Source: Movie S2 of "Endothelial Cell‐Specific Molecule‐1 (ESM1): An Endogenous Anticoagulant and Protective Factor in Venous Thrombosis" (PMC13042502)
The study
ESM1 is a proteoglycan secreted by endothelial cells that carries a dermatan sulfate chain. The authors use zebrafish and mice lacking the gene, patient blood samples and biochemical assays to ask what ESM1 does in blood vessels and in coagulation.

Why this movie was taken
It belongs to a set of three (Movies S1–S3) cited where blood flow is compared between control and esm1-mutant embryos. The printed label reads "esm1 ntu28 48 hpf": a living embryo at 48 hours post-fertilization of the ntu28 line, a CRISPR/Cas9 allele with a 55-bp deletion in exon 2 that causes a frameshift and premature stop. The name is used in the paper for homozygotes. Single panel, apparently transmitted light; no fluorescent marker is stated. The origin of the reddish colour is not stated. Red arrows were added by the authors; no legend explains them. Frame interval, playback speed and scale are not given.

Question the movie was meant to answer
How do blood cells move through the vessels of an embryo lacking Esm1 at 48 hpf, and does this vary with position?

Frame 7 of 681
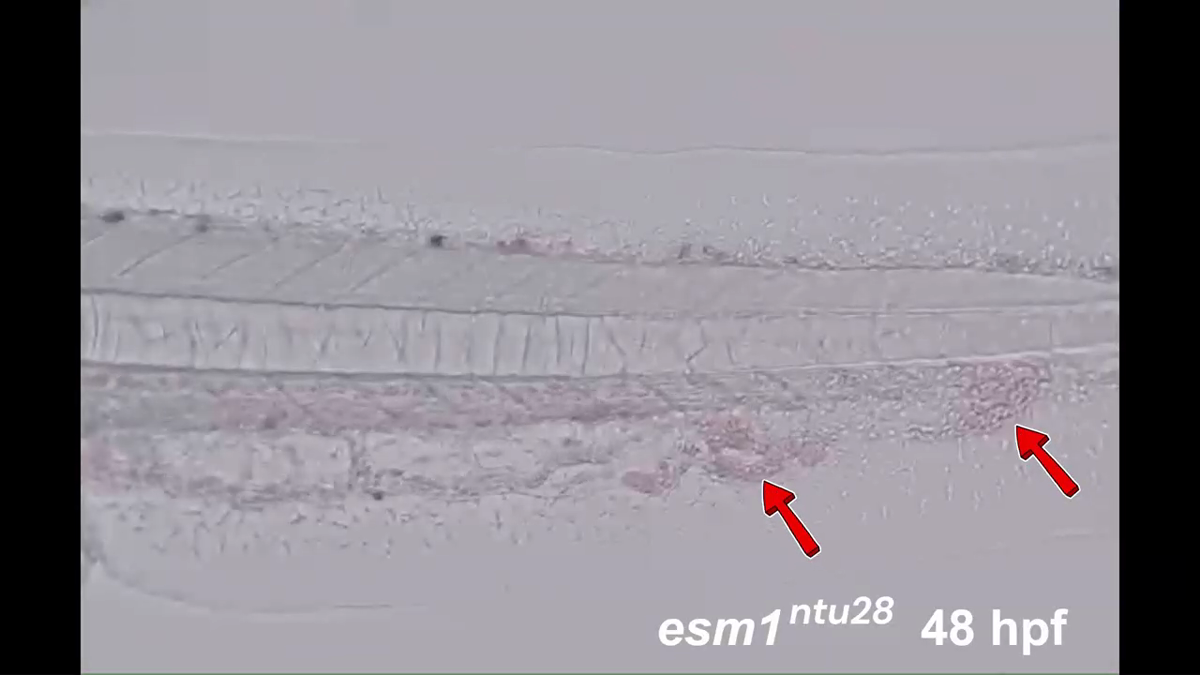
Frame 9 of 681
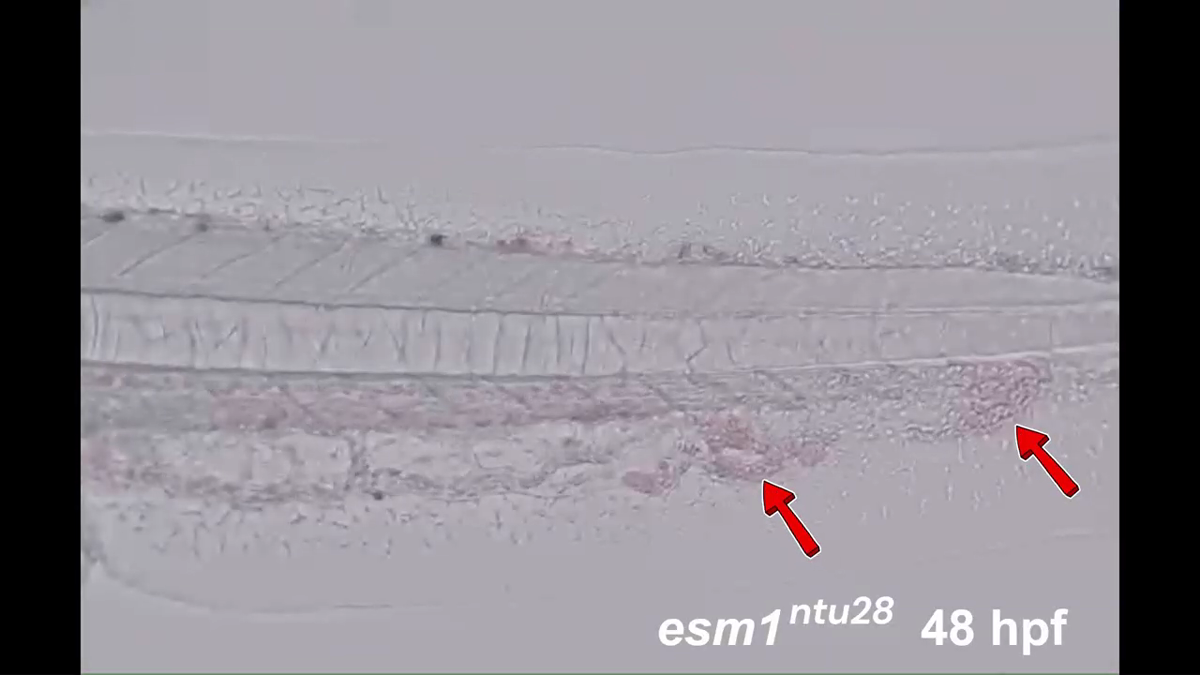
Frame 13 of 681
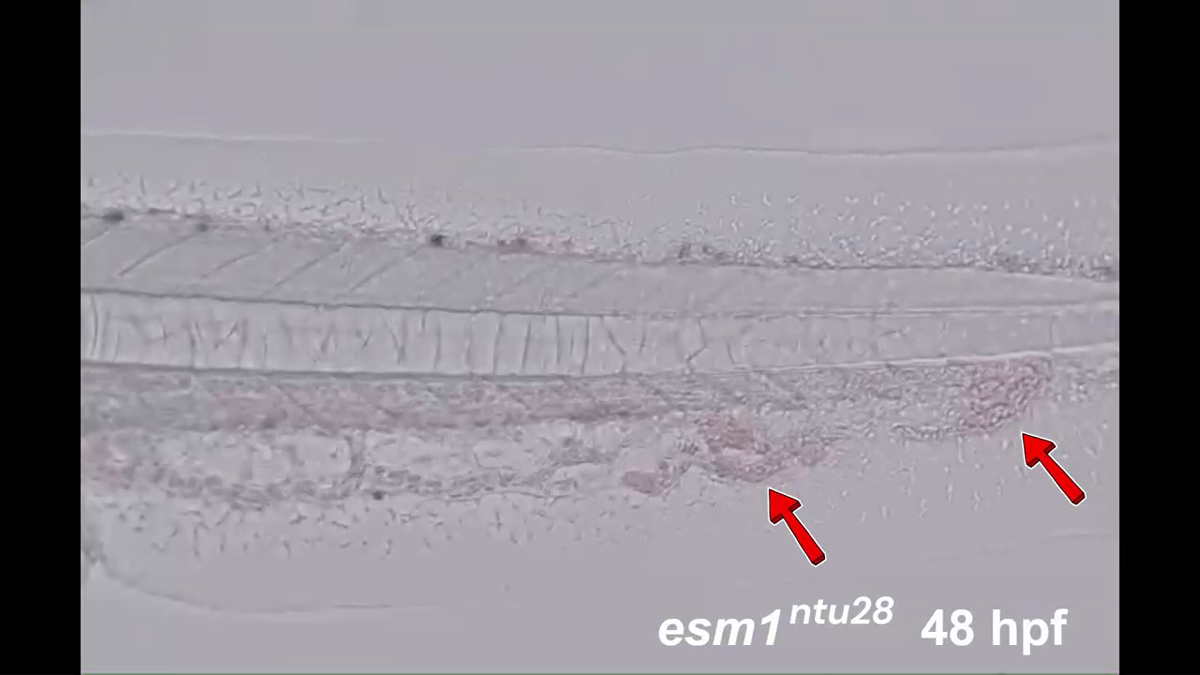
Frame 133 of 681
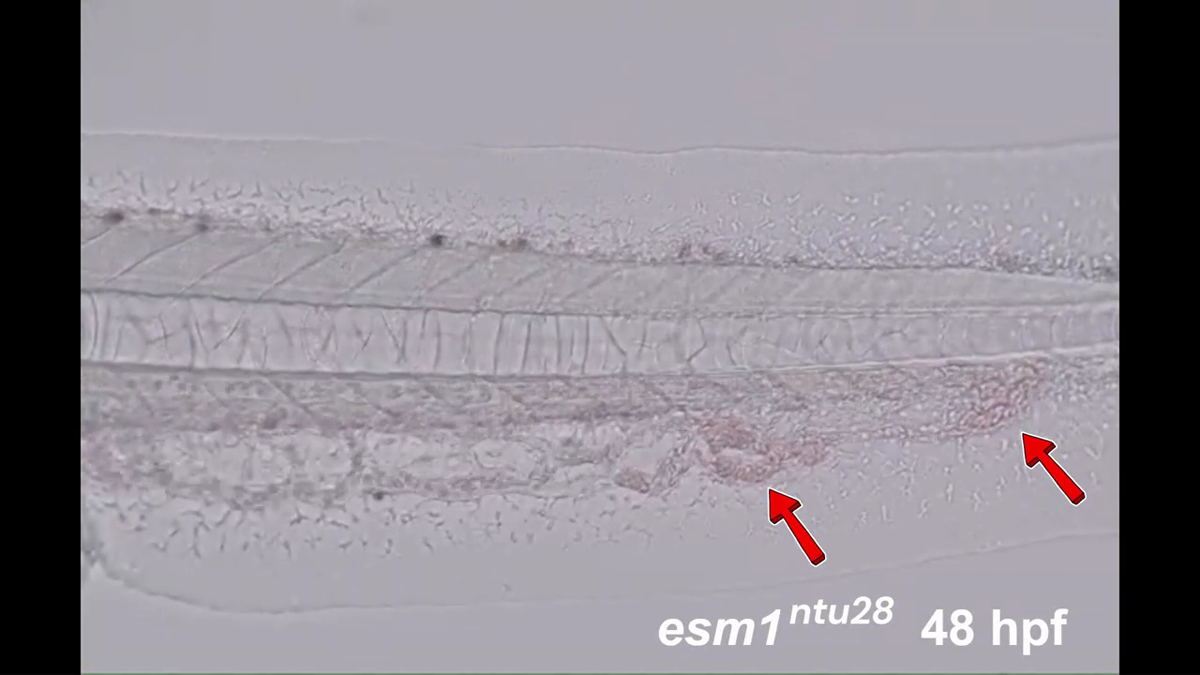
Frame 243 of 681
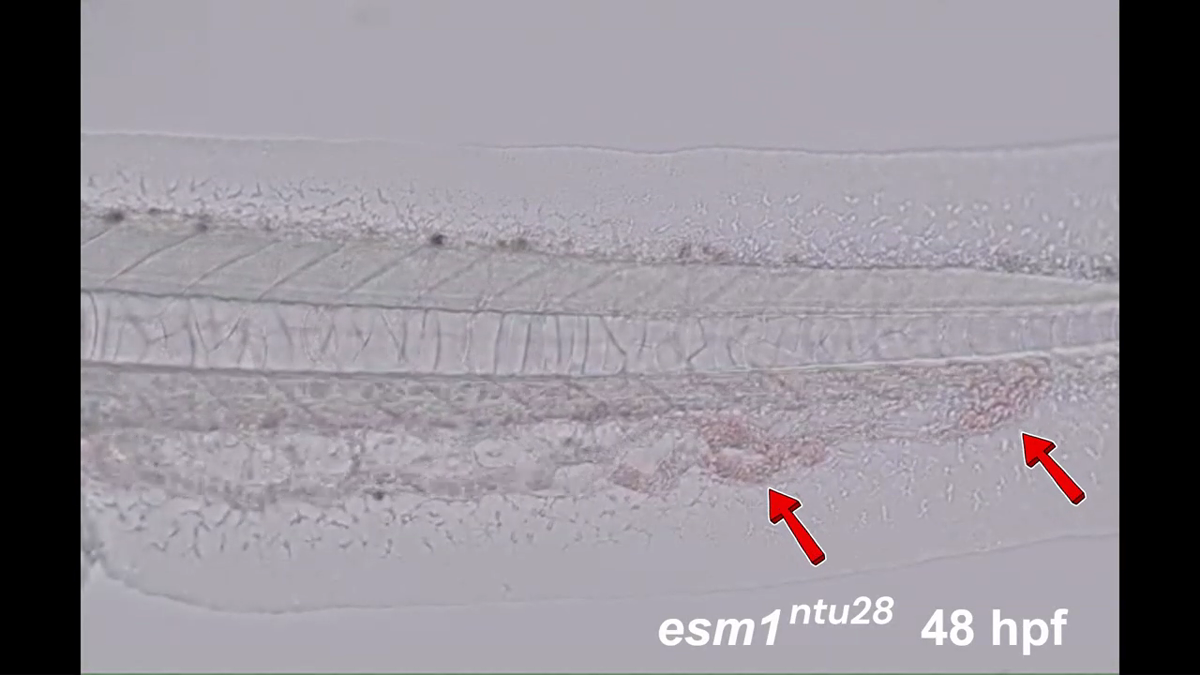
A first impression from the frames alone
Lodged cells sit inside the bend while blood rounds their outer edge. Frames: the stream skirts the tip-ward and lower edges of the patch, whose grains stay as fixed as nearby skin. In the kymograph, bands through the tissue at this end of the tail persist to the last frame beside changing speckle. Inference: the patch does not look like a simple dead end beyond the turn. It seems to occupy the space between the outward and return limbs, so it may be a bypassed inner channel that was once a shorter turn, a mural aggregate narrowing one wide lumen, or cells outside the lumen. These options predict different vessel walls and would link the defect to clotting, remodelling or leakage respectively.

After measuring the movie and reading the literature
Stuck blood cells sit inside the tail bend
In one zebrafish embryo lacking Esm1, a motionless red clump, probably of blood cells, fills the space inside the tail-tip vessel turn while moving blood passes around its outer edge.

What could not be tested comes first: one transmitted-light plane shows neither the vessel wall nor depth nor plasma entry, and the pulse measurement was not repeated with the stream masked out. So the three vessel arrangements offered by the first reader remain unseparated, and cause is untested.

Blood in the zebrafish tail runs out along the artery, turns near the tip and returns by the caudal vein, still a mesh at 48 hpf. The question was where a red patch at this turn lies relative to the moving blood.

The observation holds in 1 of 1 patch in one embryo. A motion map shows one continuous moving band from artery, round the turn and along the patch's lower edge into the return limb; the red patch is inside it. The layout is the same in 5 of 5 windows from frame 21 on; earlier frames are too noisy. Core grains keep their pattern almost as well as skin over 500 frames (0.84 against 0.85), while artery and return limb fall to about 0.2. The patch is therefore not a dead end beyond the turn, in projection. A small channel bounds its trunk side; cells appear abruptly there, so some supply is out of view.

Grains at the stream-facing edge may rock with the arterial pulse: 0.13 px, fading to noise in the core, none in skin across the stream. This would favour a soft clump touching the stream. But the signal is strongest on or beside the stream band, the artery-facing edge does not move, the edge's largest peak is at another frequency, and neighbouring non-red tissue shows some coherence. Leaked light from the stream is a serious alternative. Narrowing of the stream was not shown, and direction along the patch was not resolved.

The control also has an island inside its turn, with two nested routes, but not markedly red; lying between the limbs is partly normal anatomy. The second mutant line has three red patches beside a live stream, all trunkward of the turn. The inside-the-bend position thus repeats in 0 of 1 other mutant movies.

The paper reports slower flow and erythrocyte accumulation in the caudal vein, read as thrombosis. Its arrows mark the patch; what was read and viewed does not describe flow passing around it. Clots inside the caudal vein plexus at this age are known in smarca5 mutants. What is left as new is the position in one embryo: a new case of a known kind. The deciding test is a confocal stack of labelled wall and red cells with a plasma tracer.

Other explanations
A) Cells packed in a bypassed inner turn or plexus branch (about 0.25). For: the control has two nested routes near its tip with a static island between; at x~948 cells appear abruptly at y~404 beside the patch and run to the return limb, so a hidden route exists. Against: no closure is seen, and nothing shows flow once crossed the patch. Needs a wall image.
B) Cells outside the lumen, by leakage (about 0.1). For: position between the limbs, where tissue normally lies; the fixed core. Against: sharp margin, no evident spread, possible edge motion. Not excluded.
C) Patch at another depth, projected inside the bend (about 0.13). For: single plane; the x~948 channel suggests layering. Against: both are in focus and the stream follows the patch outline.
D) Drift, codec or arrow artefact for the main observation (about 0.02). Against: sub-pixel drift; flow regions decorrelate. For the pulse motion alone an artefact is much more likely, about 0.4.

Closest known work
Nearest: PMC8594921 (opened in passages): smarca5 mutants form erythrocyte clots in the caudal vein plexus at 2 dpf, inside vessels, partly relieved by argatroban; early clots migrate or break off, larger ones lodge. Same: age, region, clump. Left as new: only the position inside the tail-tip bend with a stream around it, in one esm1 embryo.
PMC8318303 (opened in passages): in normal caudal-vein pruning the lower branch loses flow and regresses. Same: bypassed branch as precedent. Differs: no lodged clump in the passages read.
PMC10706262 (opened in passages): pillars and meshes, occasionally in the most caudal artery near its loop. Same: an island at the turn can be normal. Differs: tissue, not red cells.
PMC7653363 (opened in passages): slc39a5 loss gives erythrocyte accumulation in a malformed plexus. Differs: vessel defect.
PMC5054008 (opened in passages): red-cell motion around plexus pillars; no lodged clump in the passages read.
PMC7826895 (abstract only): injury-induced thrombosis.

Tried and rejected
Narrowing beside the patch: band widths overlap. Patch growth: red area fluctuates (3345-5880 px from frame 69) and colour is block-coded. Creep: same as skin. Speed along the patch edge: unresolved. Vertical pulse motion: none above null. Second patch in this movie: its first spectrum peaked at 0.089, not the pulse; later its stream side gave 0.059 px (null 0.036) and its core 0.038 (null 0.033), so no clean edge-only pattern. ntu29 numbers in a check are unreliable: the skin box overlaps an arrow (R-G 13.0, correlation 0.54 to 0.96), patch correlations fall to -0.10 to 0.25 at the longest lag, and few frames remain; only short-lag persistence of the patches (0.73-0.87 against flow 0.36-0.41) and the maps are used.

